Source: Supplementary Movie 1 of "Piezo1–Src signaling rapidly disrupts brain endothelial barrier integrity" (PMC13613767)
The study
The authors work with HBEC-5i, an immortalised human brain microvascular endothelial cell line grown as a confluent layer on gelatin. They use Yoda1, a drug that activates the mechanosensitive calcium channel Piezo1, with or without kinase inhibitors such as the Src inhibitor saracatinib, and test how this affects protein phosphorylation, cell junctions and barrier function.

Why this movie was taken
It is the control recording, without Yoda1, for companion movies of cells given Yoda1 alone or Yoda1 plus saracatinib. The paper says controls received matched vehicle (DMSO, at most 0.1%); whether and when it was added in this movie is not stated. Single greyscale panel, apparently transmitted light (phase-contrast-like) with no fluorescent marker visible; the exact imaging mode is not given in the main text. The recording covers 40 min; the frame interval is not stated and no clock is printed. Scale bar 100 µm. The black side bands are empty.

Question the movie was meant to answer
How do the shape of the cells and the contacts between them behave over the recording under control conditions?

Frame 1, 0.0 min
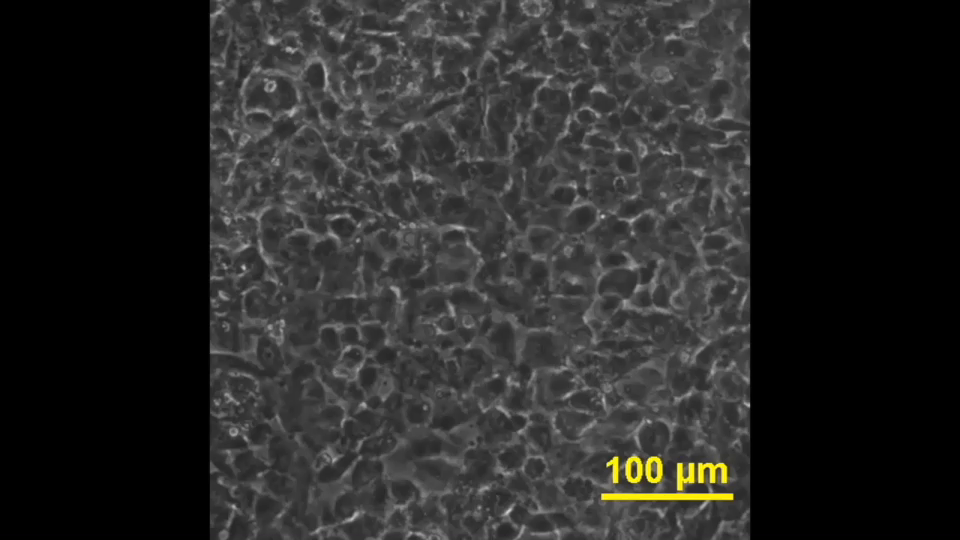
Brain microvascular endothelial cells form the wall of brain capillaries, and their barrier depends on neighbours staying sealed together. In such cells, VE-cadherin adherens junctions and claudin- and occludin-based tight junctions connect through adaptor proteins to actin. Actomyosin tension therefore both supports the contacts and, when excessive, can pull them apart. Piezo1 links force to this machinery: membrane tension opens it, calcium enters, and downstream kinases, potentially including Src, can alter junctions and contractility. Yoda1 opens the channel chemically. This recording omits it, so it shows how much the layer remodels on its own over 40 minutes.

At the start the HBEC-5i cells make a crowded, essentially continuous sheet. Most are compact and polygonal to rounded, roughly 15–30 µm across, with a few broader or elongated cells among them, and they lack a shared alignment, as expected without flow. Bright rims outline many cells, probably where thickness changes at margins and overlaps; they do not report junction proteins. I see no unequivocal cell-free gap, although flat grey patches between cells could be thin lamellae or small openings. Scattered small refractile bodies are probably debris or rounded, dying cells. The sheet looks confluent, but transmitted light cannot show whether it is tight or whether Piezo1 is quiet.

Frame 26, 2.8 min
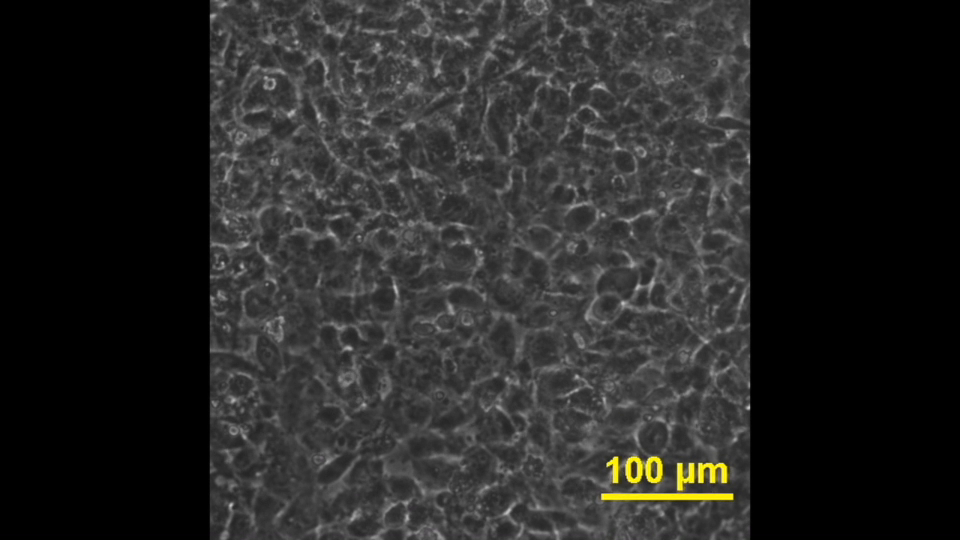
The endothelial cells are tightening a layer that still has thin spots. Several smooth, pale patches between cells, the largest about 20 µm across, keep sharp borders, so they are probably very thin lamellae or small cell-free openings. One in the lower left is already narrowing as its neighbours advance. Local lamellipodia close gaps this way in other confluent endothelia (PMC4320108); here no actin is labelled.

Meanwhile individual cells reshape their margins within minutes, even without Yoda1. The large domed cell near the upper left flank begins to lose its smooth arc, and its rim weakens. Right of centre, the smaller partner of a broad oval cell takes on a rounder, sharper outline while staying against its neighbour. In the lower left, a small irregular bright-rimmed loop collapses into a compact refractile spot, perhaps a retracting protrusion or a shrinking, dying cell.

These shifts are a few micrometres and differ from cell to cell, which suggests local protrusion and actomyosin pulling rather than a sheet-wide contraction; some rim changes could instead reflect cell height or focus. No gap opens.

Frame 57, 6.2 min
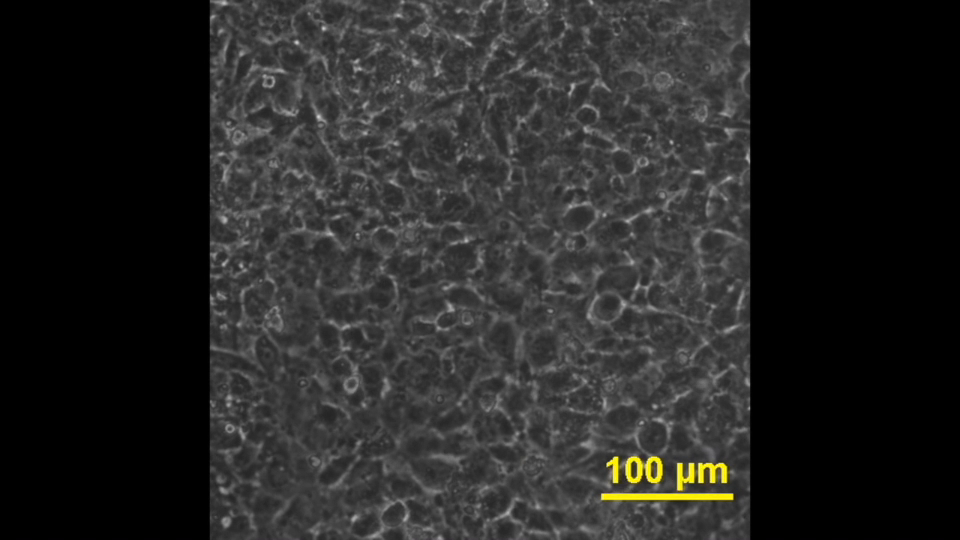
The sheet is closing its thin spots while cells remodel one by one. The pale patch in the lower left shrinks to a narrow bright sliver, a larger one at lower centre fills with cell texture from its edges, and another near the lower left flank is nearly gone. Neighbouring lamellae have probably advanced over them. Rim contrast across the field also drops slightly, which fits cells spreading and flattening, although settling focus could do the same.

The large domed cell near the upper left continues to change: a paler area replaces part of its dark interior and its lower edge becomes indented, consistent with spreading, folding or a neighbour pushing beneath it. Right of centre, the smaller partner stays round and sharply rimmed against its broad neighbour, whose own outline softens. The rounding therefore persists, perhaps through local cortical tension, but nothing here identifies it as mitosis.

In the lower left, a bright margin beneath two small dark cells fades while a small rounded outline emerges below it, suggesting a local change in height or overlap. The nearby refractile body alternates between ring-like and irregular, so I would not call that progressive death. No new gap opens.

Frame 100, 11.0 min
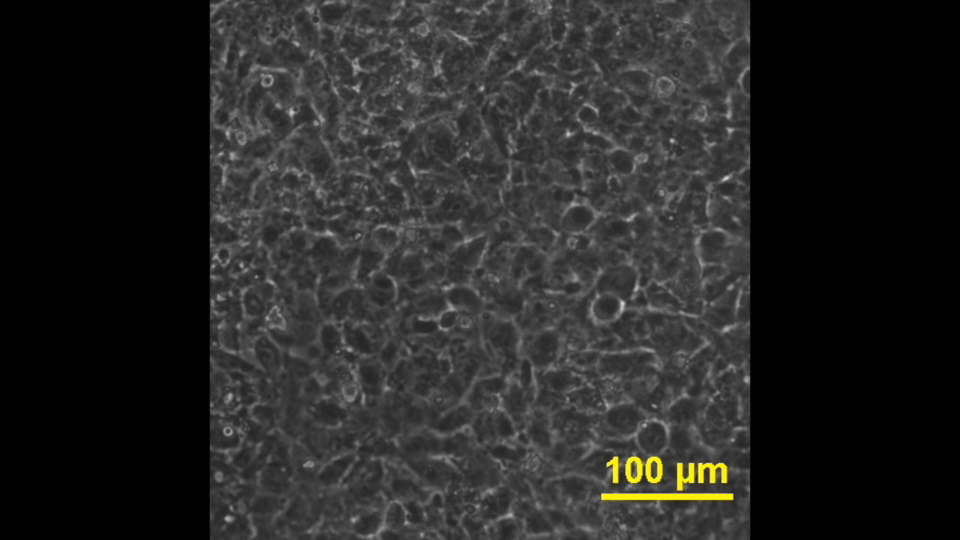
Tension is probably building along selected cell edges as the layer finishes closing. Below and to the right of the round cell, faint broken edge segments consolidate stepwise into a nearly straight margin about 50 µm long. In other endothelia, actomyosin cables can straighten edges this way, but a lamella thickening or sliding over its neighbour would look similar without actin labelling.

The round cell itself becomes more circular and slightly more compact, with a brighter rim, while still touching its broad neighbour and the thin line running from its side. This fits increasing cortical tension, possibly early mitotic rounding, though no condensed chromosomes are visible.

The last of the lower-left pale patch shrinks to a bright point, and cell texture now covers the lower-centre one. Near the centre, a small rim-bounded oval profile turns dark and slot-like, probably a cell body thickening as it contracts.

Elsewhere a cell near the centre sharpens into a wedge, a round cell at the lower edge narrows, and the lower margin of the upper-left domed cell breaks down to a bright point. This mixture argues against a coordinated contraction, and I see no gap opening.

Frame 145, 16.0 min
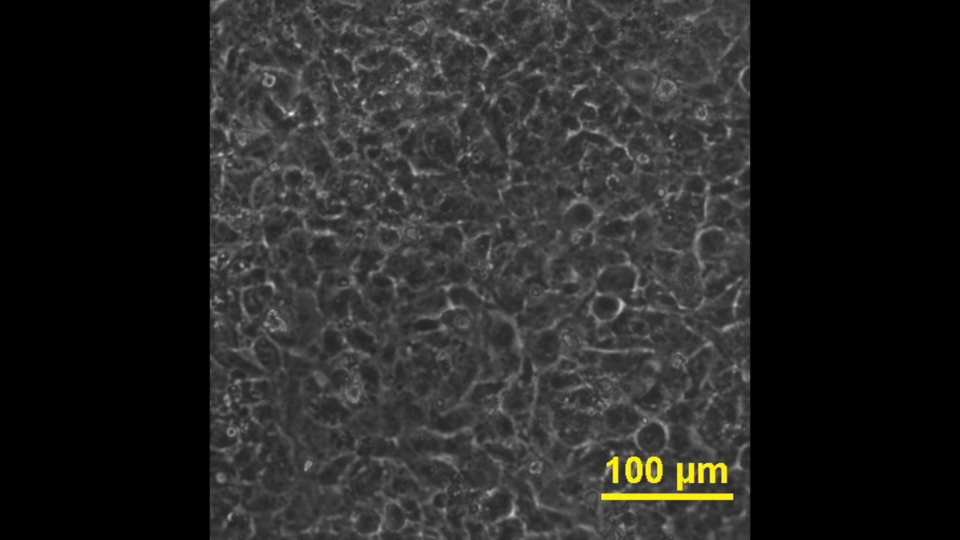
A cell in the upper right divides inside the closed sheet. Round until about 11 min, it elongates by 13–14 min while two paler bars move apart inside it, pinches at its middle near 15 min, and by 16 min is two small dark cells, each with a bar-shaped inclusion. The bars are probably separating chromosome sets, though DNA is unlabelled. Neighbours stay against the dividing cell and no gap opens, so a division need not break the layer.

Near the centre, the wedge-shaped cell narrows progressively: its slanted right margin first brightens and curves, then is a short, steep line ending at a granular spot. The cell is probably retracting that side, or a neighbour is sliding over it. Just below, a small rounded profile beside the dark slot-like one pales as a ring-like refractile body spreads against it, yet remains traceable. Both look like cell bodies rather than openings, because the thin spots of this sheet looked pale.

The round cell right of centre becomes less circular and its rim thins, which weakens my suggestion of early mitotic rounding there. The long margin below it loses its hooked end and becomes straighter.

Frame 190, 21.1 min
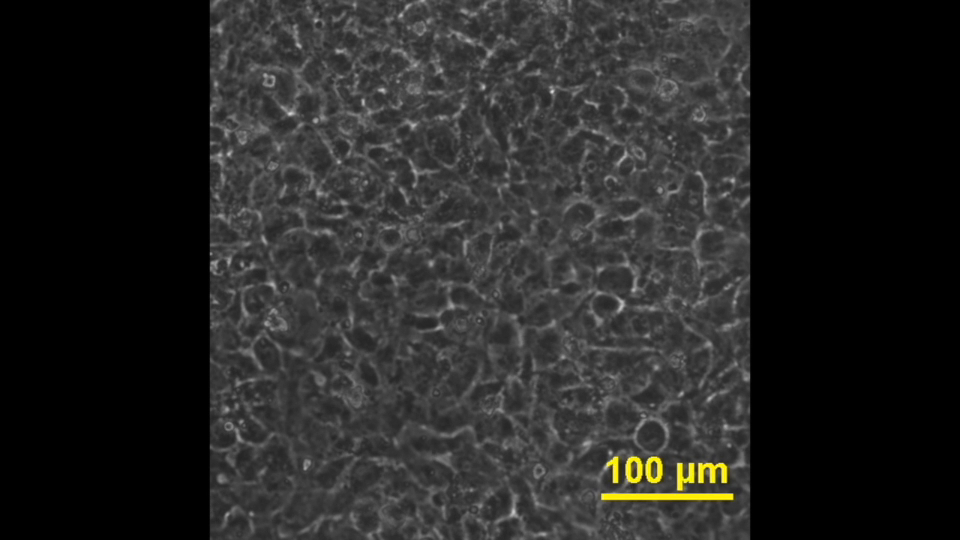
The two daughters in the upper right settle in as separate cells. A bright border forms between them at about 17 min and persists, and the bar inside each runs roughly parallel to it, as expected when chromosome sets have moved apart across a new contact. The border's brightness shows a thickness step, not junction proteins.

Several other shape changes prove reversible, which fits fluctuating actomyosin tension and lamellar overlap better than progressive retraction. The wedge-shaped cell near the centre regains a closed outline with two visible sides, so a neighbour's edge may have covered it temporarily. The round cell right of centre loses more of its circularity, becoming flat-topped and tapered where it meets its neighbours, which further weakens the mitotic reading for it.

The long straight margin below that cell thins and fades, while farther right broken edge segments join gradually into a curved border. Tension or overlap has probably shifted between edges.

The round cell above the scale bar stays about 25 µm wide and sharply rimmed, and now carries a pale oblique bar inside. It is probably in mitosis, perhaps at metaphase. No gap opens.

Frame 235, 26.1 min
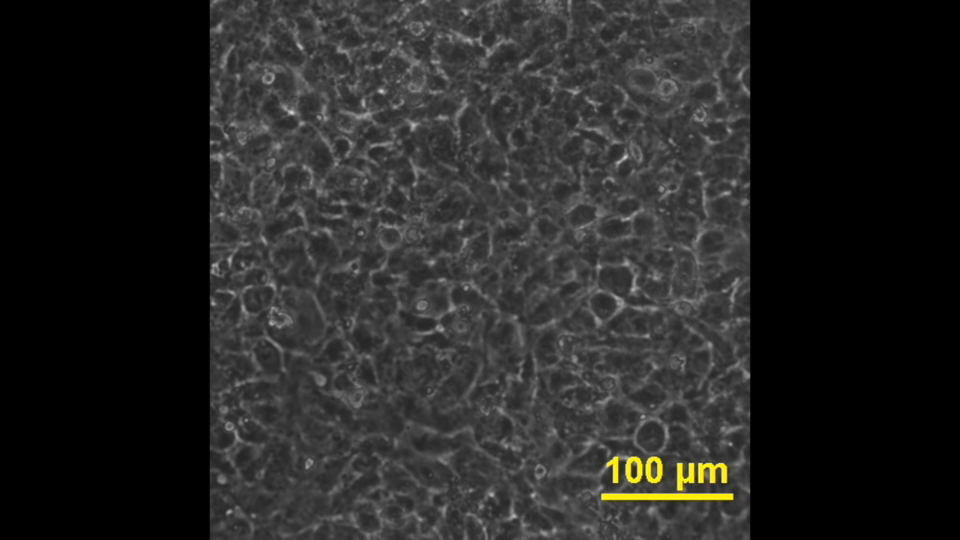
Several endothelial cells are becoming more polygonal, probably because tension is balanced across shared contacts rather than rounding each cell individually. The round cell right of centre loses its curve and ends angular and thin-rimmed, with corners meeting neighbouring edges, while its broad partner also becomes more angular. Neighbours pulling through adherens junctions could produce this, and it further weakens the mitotic reading, though a flatter cell would also lose its bright rim.

A broad oval cell up and to the right of the centre also loses its smooth arc, but it may be a different case: a short pale bar shows inside it from about 21 min, so it may be entering division. The round cell above the scale bar keeps its rim and its oblique bar, consistent with metaphase.

The long margin below the pair fades to faint parallel lines, so its tautness or overlap was temporary. In the lower left, a large smooth-looking cell acquires a long curved edge from about 22 min that persists, consistent with a thickening border or an advancing lamella.

A refractile body appears abruptly left of centre at about 22.5 min and then drifts some 15 µm, so loose debris settling on the cells is more likely than local cell death. No gap opens.

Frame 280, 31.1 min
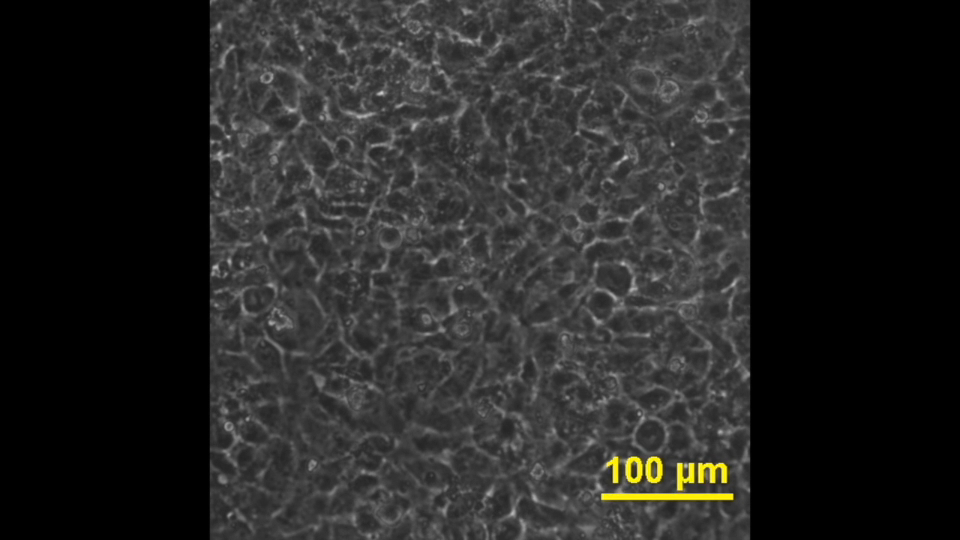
A second cell divides while its neighbours hold the sheet closed. The broad oval cell up and to the right of the centre pinches from about 26.6 min and by 29 min is two dark cells, one clearly smaller in outline, with a bright border between them by 31 min. A small bleb-like outline appears beside the larger one as it pinches; blebbing is common while daughters rebuild their cortex, though debris is possible here. No gap opens around the pair.

The round cell above the scale bar is still rounded with its internal bar, so it is probably waiting at or near metaphase. In dividing cells generally, a contractile actomyosin cortex shapes internal pressure into this roundness against neighbours (PMC5668354).

Near the centre, the dark slot-like profile shortens from its left end. Part of this is real, but from about 29.5 min the drifting refractile body lies over it, so its apparent loss by 31.1 min is partly concealment. The body moves outward until about 28 min and then reverses, perhaps riding on a moving cell surface.

The curved edge of the large lower-left cell weakens late, so that change was temporary.

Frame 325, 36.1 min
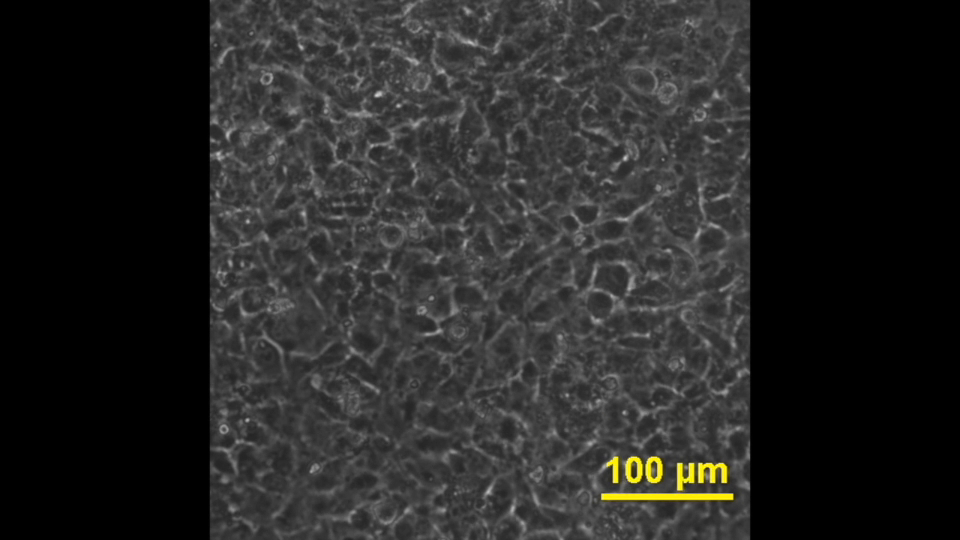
The round cell above the scale bar divides. Its single internal bar becomes two parallel bars near 32 min, the cell lengthens across them by about 34 min, its flank indents near 35 min, and by 36.1 min an oblique bright border separates two dark cells. The new border runs nearly parallel to the earlier bar, as expected for anaphase and cytokinesis after a metaphase plate, though DNA is unlabelled. Its bright rim disappears because the daughters flatten and regain angular contacts, and neighbours stay against them without a visible hole.

The daughters of the earlier division up and to the right of the centre become darker and more angular, with a strong border between them, so they too are fitting into the polygonal sheet. Near the right flank another cell gains a closed polygonal outline.

Near the centre, the dark slot widens again by 33.6 min as the refractile body moves off it. It is most likely a thick cell body partly covered for a time, not an opening.

On the large lower-left cell, a refractile body abruptly becomes flatter and granular between 34.4 and 35.2 min, perhaps debris or a dying fragment shifting. The rest of the sheet looks continuous.

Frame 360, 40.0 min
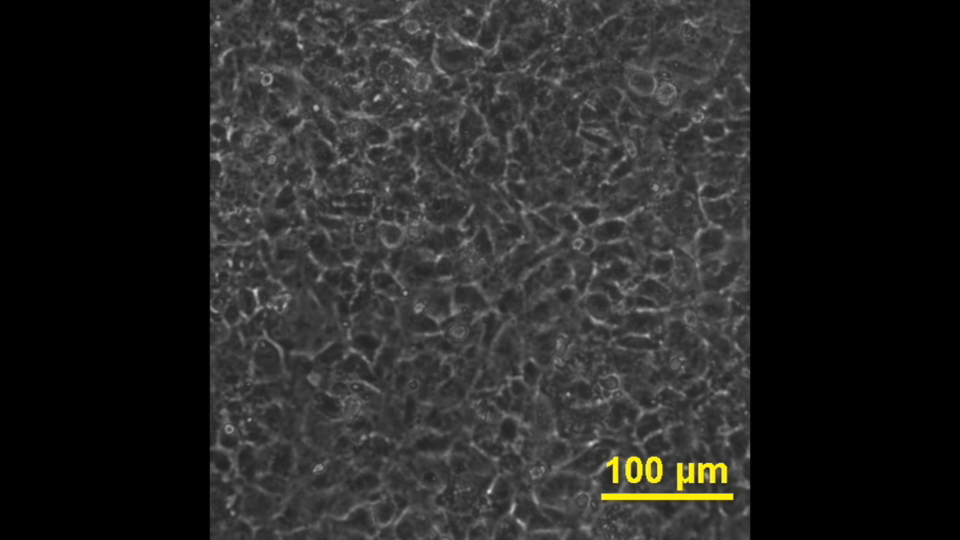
The endothelial sheet ends the recording closed, with new daughter cells fitting into it. Above the scale bar, the bright border between the two daughters strengthens until about 38 min and persists, and both stay as compact dark cells against their neighbours. The pair up and to the right of the centre also stays together.

Right of centre, the broad angular cell pressed against a small round neighbour loses its strong outline: its far side frays from about 37 min and most of the outline is gone by 39 min, although one side edge remains. The round neighbour stays, with a thinner rim. The broad cell probably flattened or was covered by a lamella, since cell texture, not a clear hole, occupies its place.

In the lower left, a cell with a curved margin gains a more closed, arched outline. The granular refractile body nearby becomes angular and the cells beside it look narrower, perhaps debris or a dying fragment being pulled by moving surfaces.

Over 40 minutes, this control shows early closing of thin spots, continual remodelling and at least three divisions, without layer-wide contraction or large gaps. It cannot establish junction tightness or Piezo1 activity.

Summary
Brain endothelial cells keep a barrier by balancing actomyosin pull and lamellar spreading against adhesion at shared junctions. Without Yoda1, this HBEC-5i sheet first closed its thin spots: smooth pale patches between cells, up to about 20 µm across, shrank from the start and were mostly filled by 11 min. It then remodelled locally, in mixed directions. At least three cells divided within the sheet: one in the upper right (elongating by 13–14 min, new border by 17 min), an oval cell up and to the right of the centre (about 26.6–29 min) and the round cell above the scale bar (internal bar doubled near 32 min, border by 36 min). Other changes were reversible shape shifts. Right of centre, a cell was most circular near 11 min and angular by 26 min without dividing; a margin below it straightened by 11 min and faded by 26 min; and a wedge-shaped cell near the centre narrowed by 16 min and regained its outline by 21 min. Fluctuating tension and overlap probably explain these, though cell height or focus may contribute.

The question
The movie answers this largely at the level of shape. Under control conditions, cells changed outline within minutes, often reversibly, and some rounded, divided and flattened again, while contacts looked continuous: comparing 0.0, 21.1 and 40.0 min shows many altered outlines but no layer-wide contraction, common alignment or large gap. The change common to many cells was early and ran toward closure: pale patches filled and rim contrast fell by nearly a tenth over about 8 min, then stayed flat. In the companion Yoda1 recording, rim contrast instead rose by about a tenth over some 9 min before falling, so the early trends run in opposite directions, although each is one field and focus may contribute. Contacts are inferred from bright margins, so junction composition and tightness remain unknown, and the movie does not show whether vehicle was added.

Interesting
First, cells divide in the confluent sheet without a visible gap. Above the scale bar, the new border at 36 min lies nearly parallel to the bar seen at 21–29 min. I am confident of the divisions, less so that the bars are chromosomes. Live DNA and VE-cadherin labels with a local tracer-capture assay on biotinylated gelatin would show whether the junction leaks during cytokinesis. Division is also a source of rounding unrelated to treatment, so counts of rounded cells in the companion movies should exclude it.

Second, the pale patches that fill by 11 min may be true openings or very thin lamellae, and their closure may be recovery from handling before imaging. Confidence in the closure is good, in its cause low. Recording for an hour before any addition, with a membrane label, would test it; Rac1 inhibition should slow it if lamellipodia do the closing, as in other endothelia (PMC4320108).

Third, some outlines vanish while cell texture remains, as in the broad cell right of centre after about 37 min, which suggests cells sliding over one another in a partly stacked layer. Confidence is moderate to low, because flattening looks similar. Confocal stacks of mosaically labelled cells with VE-cadherin would separate these.

